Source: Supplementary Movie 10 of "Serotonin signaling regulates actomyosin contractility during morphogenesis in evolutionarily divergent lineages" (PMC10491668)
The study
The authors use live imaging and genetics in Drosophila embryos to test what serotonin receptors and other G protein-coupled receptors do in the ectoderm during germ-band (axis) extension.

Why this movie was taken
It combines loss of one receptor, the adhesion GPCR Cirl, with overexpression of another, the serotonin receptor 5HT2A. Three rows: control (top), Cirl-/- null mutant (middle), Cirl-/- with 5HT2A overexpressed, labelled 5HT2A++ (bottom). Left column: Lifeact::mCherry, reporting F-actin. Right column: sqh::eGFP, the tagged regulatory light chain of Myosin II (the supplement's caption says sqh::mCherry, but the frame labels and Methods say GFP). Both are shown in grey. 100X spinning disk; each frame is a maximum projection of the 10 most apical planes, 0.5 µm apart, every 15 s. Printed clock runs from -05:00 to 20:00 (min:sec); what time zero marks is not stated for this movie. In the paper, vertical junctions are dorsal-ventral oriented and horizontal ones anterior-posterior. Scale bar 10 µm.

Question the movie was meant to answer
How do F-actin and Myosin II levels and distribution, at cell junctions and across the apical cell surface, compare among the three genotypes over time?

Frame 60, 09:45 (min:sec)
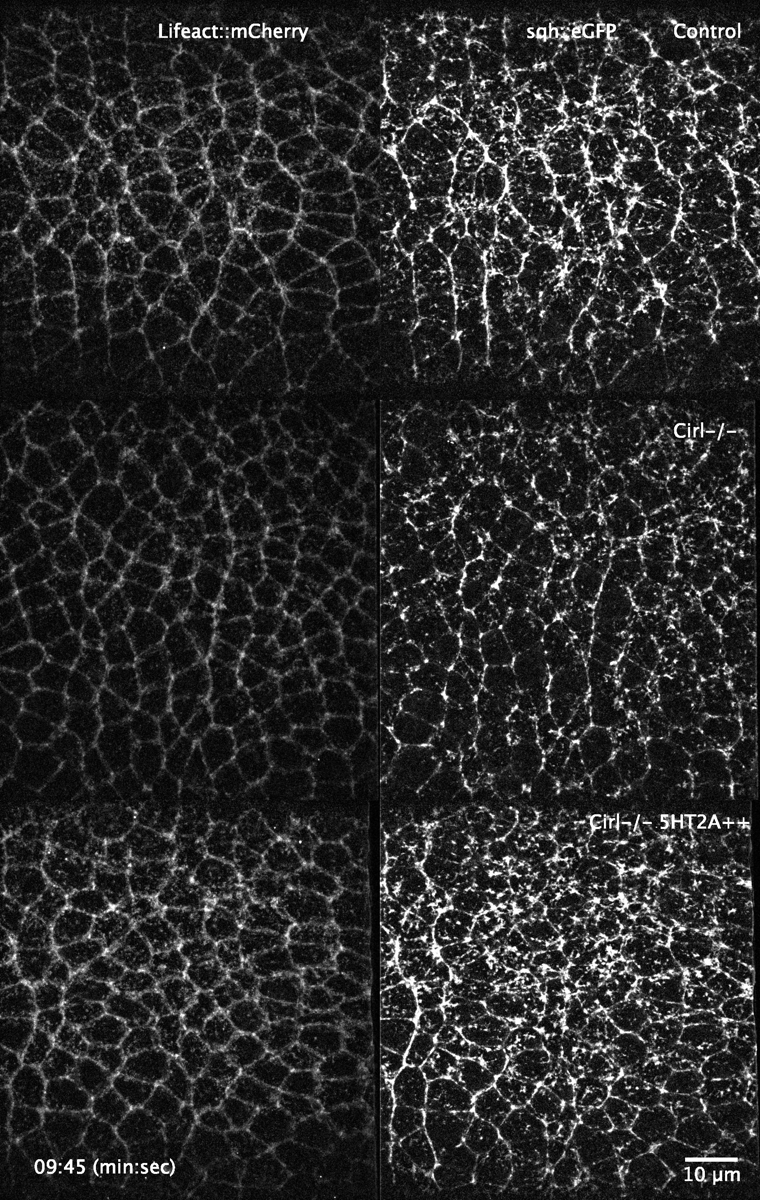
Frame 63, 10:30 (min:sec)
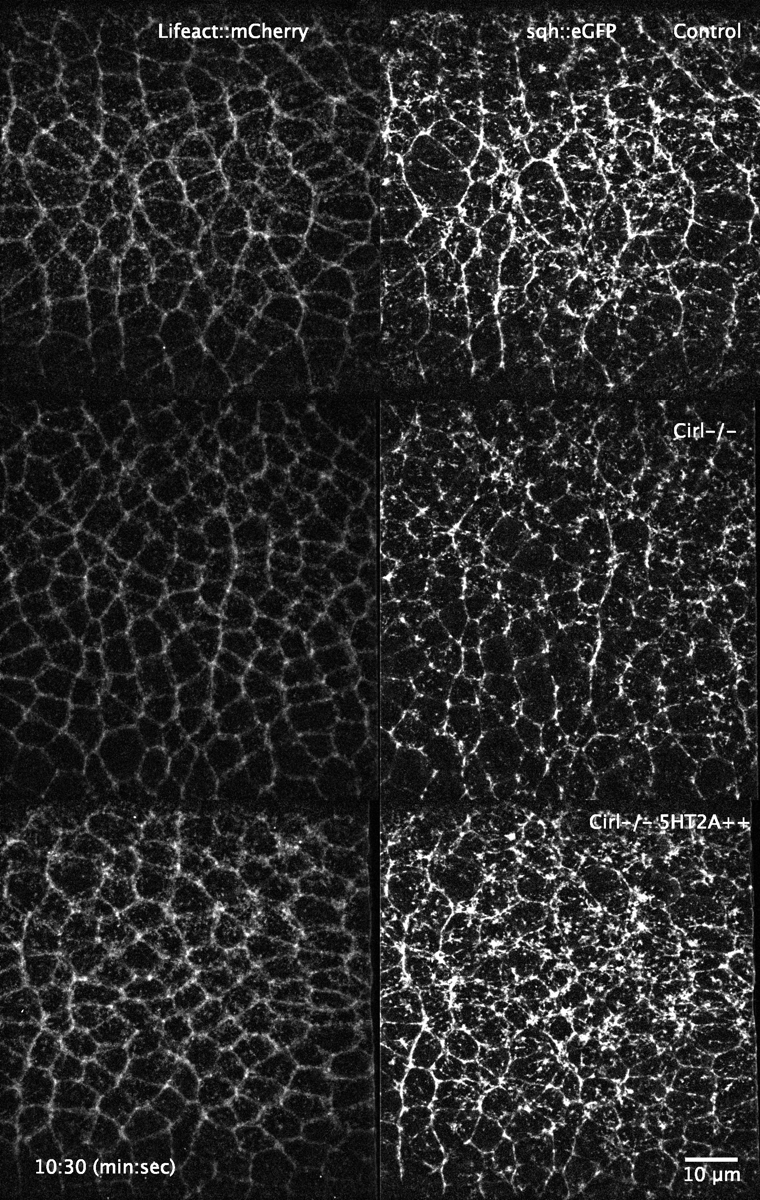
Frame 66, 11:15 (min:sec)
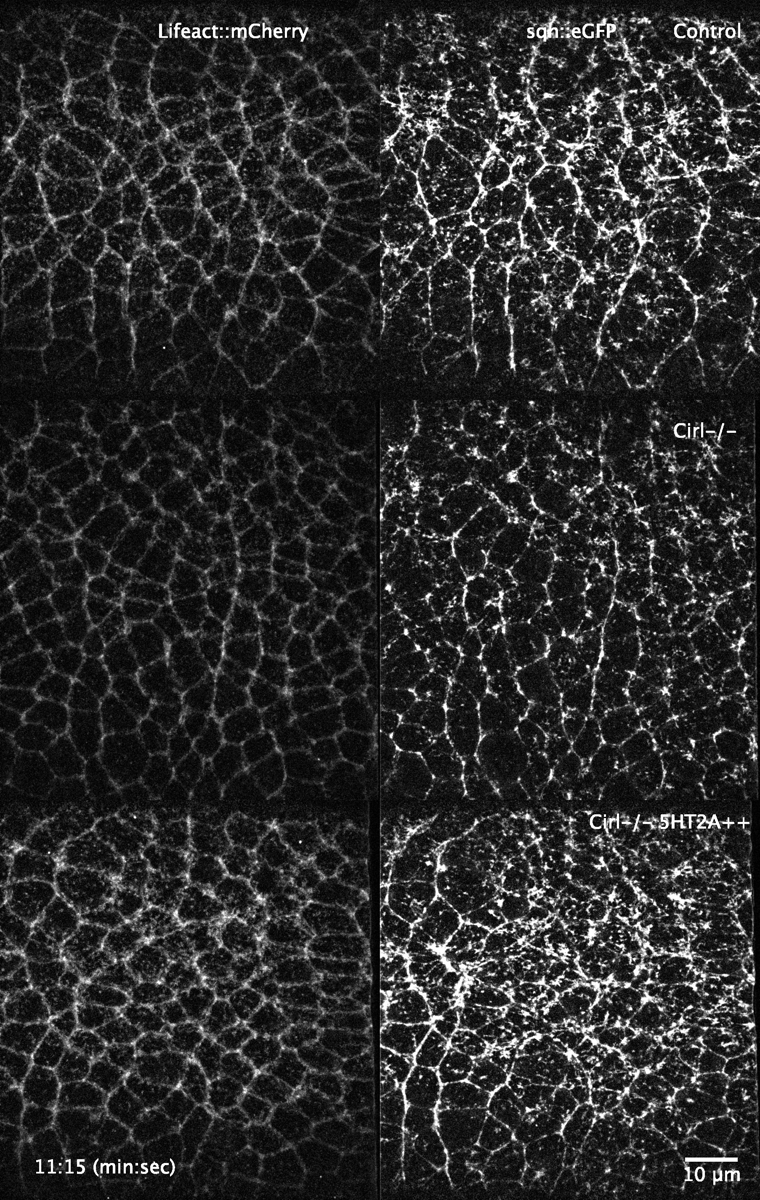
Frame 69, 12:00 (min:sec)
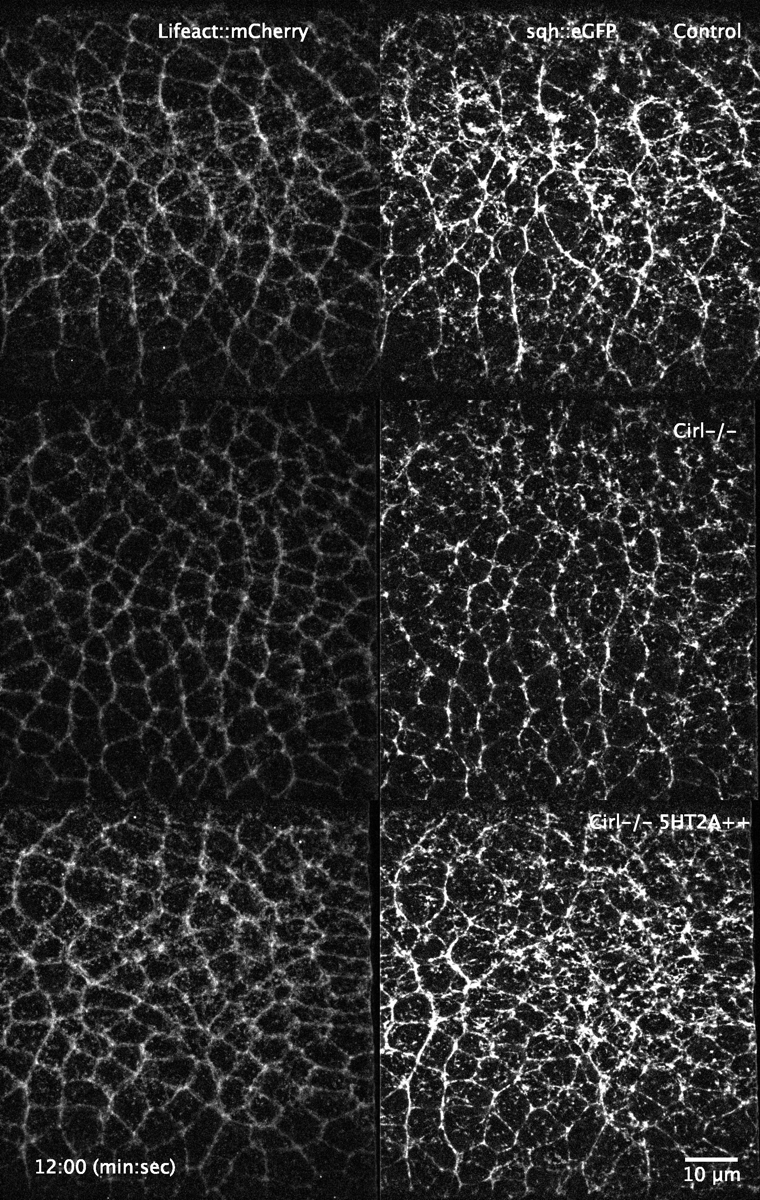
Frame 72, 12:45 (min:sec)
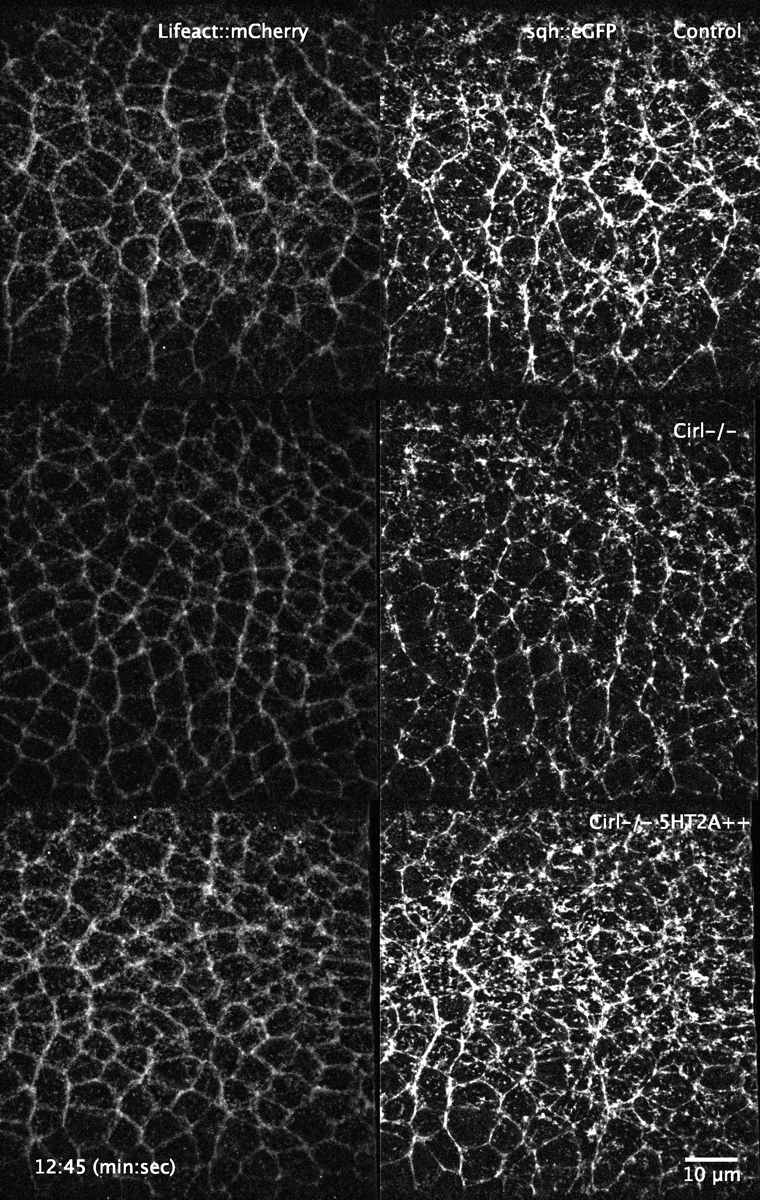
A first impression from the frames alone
Apical Myosin II forms anterior-posterior streaks across neighbouring cells, and apices end wider along that axis. From about 09:15, Myosin II clusters in this sheet look less like isolated medial spots and more like streaks along the anterior-posterior axis. Apices become wide in the same direction (dorsal-ventral to anterior-posterior ratio about 0.83 at the end, against 0.97 in control, as estimated earlier). Higher 5HT2A activity alone would predict more motor, not motor at right angles to the normal vertical bias. The motor may be aligning to anterior-posterior tension. Alternatively, horizontal junctions that would normally be cleared keep their load, or the medial network is stretched passively with the cells. Streaks and shape are seen; the cause is inference. Streaks could also be horizontal junctions lying close together in flattened cells.

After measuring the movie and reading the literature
Motor streaks appear in stretched cells, control included
In one fly embryo lacking Cirl and overproducing a serotonin receptor, cells end up stretched head-to-tail and their contractile motor forms weak streaks the same way, but one control embryo in another movie of the paper stretches even more and shows a similar bias for part of the time, so this one embryo cannot show that the genotype causes it.

What could not be tested comes first. The Cirl-/- 5HT2A++ genotype appears as one embryo in this movie and in none of the five others opened, so nothing here separates genotype from embryo, stage or field position. Tension was not measured, and the order of shape and streaks could not be resolved.

What is seen is real. In that embryo the area-weighted DV/AP ratio falls from 1.28 to 0.80, against 1.44 to 0.95 in control and 1.41 to 0.94 in Cirl-/-. With everything within about 1.2 um of a junction masked, medial Myosin II keeps a small AP bias: 0.084, against 0.027 and 0.019; a wider mask agrees. Loss of the bias after masking was a proposed refutation, and it fails. Much of what the eye sees is still junctional: 61% of AP-oriented energy lies within 4 px of junctions, as in control, and there the usual vertical bias is gone (+0.008 against -0.115).

Other movies weaken the genotype reading. Of 12 panels measured late, five end at DV/AP about 0.80 or less, including two of four controls; Movie 8 control and Toll-2,6,8 RNAi both reach 0.72. Medial bias of 0.03 or more in the final bin occurs in three of these five and none of the other seven. The RNAi sheet looks just as streaked. So neither AP-wide cells nor streaks need this genotype.

Cell shape is not a full explanation. The double has the highest final bias of the 12 panels, and at matched aspect it exceeds its control (0.062 against 0.013). Movie 3 control is AP-wide without the bias. The panel correlation is only 0.50, and late in the double shape hardly predicts bias from cell to cell (r -0.04). On the other side, round cells in Cirl-/- (0.046) and in 5HT2A++ with Cirl (0.063) come close to the double (0.066).

The paper shows this genotype in Fig. 3h-k, n=8: AP-junction Myosin II is restored and polarity is below control significantly only at T5. I found no medial orientation or aspect ratio, but Supplementary Fig. 11, with the same genotypes, was not available. AP stretching of germ-band cells by the posterior endoderm, greater when intercalation is poor, is published, as is apical actomyosin aligning with the resistant axis in the ventral furrow.

My reading (inference, about even odds): a known kind of behaviour, AP-wide cells with motor partly following, perhaps with unpolarised loading of horizontal junctions. Measuring both quantities in the authors' eight embryos per genotype, matched for stage, would decide.

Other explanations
1. Loss of junctional planar bias: without Cirl, extra 5HT2A signal loads horizontal junctions as well as vertical. About 25% as main cause. For: near-junction S +0.008 against -0.115 in control; Fig. 3i AP-junction Myosin II well above Cirl-/-; Fig. 3j polarity below control at T5. Against: polarity n.s. at T0, T10, T15, n=8; medial pixels show the bias too; flattened cells alone would lower near-junction S.
2. Genotype-specific active alignment of medial motor to AP tension: about 10%. For: residual S at matched aspect and highest S of 12 panels. Against: one embryo; Movie 8 Toll RNAi S 0.069 with Cirl present; round Cirl-/- cells 0.046 and round Movie 8 5HT2A++ cells 0.063; no lead or lag resolved.
3. Stage or field position alone: about 12%. For: the double starts less DV-elongated (1.28 against 1.44); four control panels end from 0.72 to 0.95. Against: Movie 10 control plateaus near 0.93-0.95.
4. Imaging artefact: about 3%. Against: noise is isotropic. For: dark-region S is 0.078 in the double and 0.026 in control, and 0.04-0.06 in Movie 8; those regions hold faint tissue signal, but a small display or camera contribution is not fully excluded.

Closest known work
Nearest, PMC4636290 (opened passages): germ-band cells elongate in AP under pull from the posterior endoderm, more so when intercalation is reduced. Same: AP-wide germ-band cells. Differs: no GPCR genetics and no medial Myosin II orientation in the germ band, though cable-like meshwork oriented to the endoderm is seen in acellular embryos.
PMC5440693 (opened passages): apical actomyosin fibres align with the axis of greater mechanical resistance and span cells. Same: AP supracellular fibres. Differs: ventral furrow.
PMC9940909 (opened passages): junctional Myosin II anisotropy stays nearly static along DV in extension. Differs: opposite axis, junctional.
PMC4915814, PMC11081494, PMC11756375: abstracts only.
PMC10491668: source, opened passages.
Left as new: only the weak AP bias of medial Myosin II and the lost net vertical bias near junctions in one Cirl-/- 5HT2A++ embryo.

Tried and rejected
First segmentation split cells on noise and was replaced; control segmentation late remains less clean. First registration attempt gave no output. Lead/lag inconclusive, detrended correlations at most 0.26. Absolute S across movies is weak evidence (different fluorophore, resolution, rescaling); Movie 3 5HT2A++ has S near -0.17, possibly leak from bright cables. The idea that shape alone explains the streaks was not upheld. Movie 2 was opened but not measured, and no calls remained to do so.

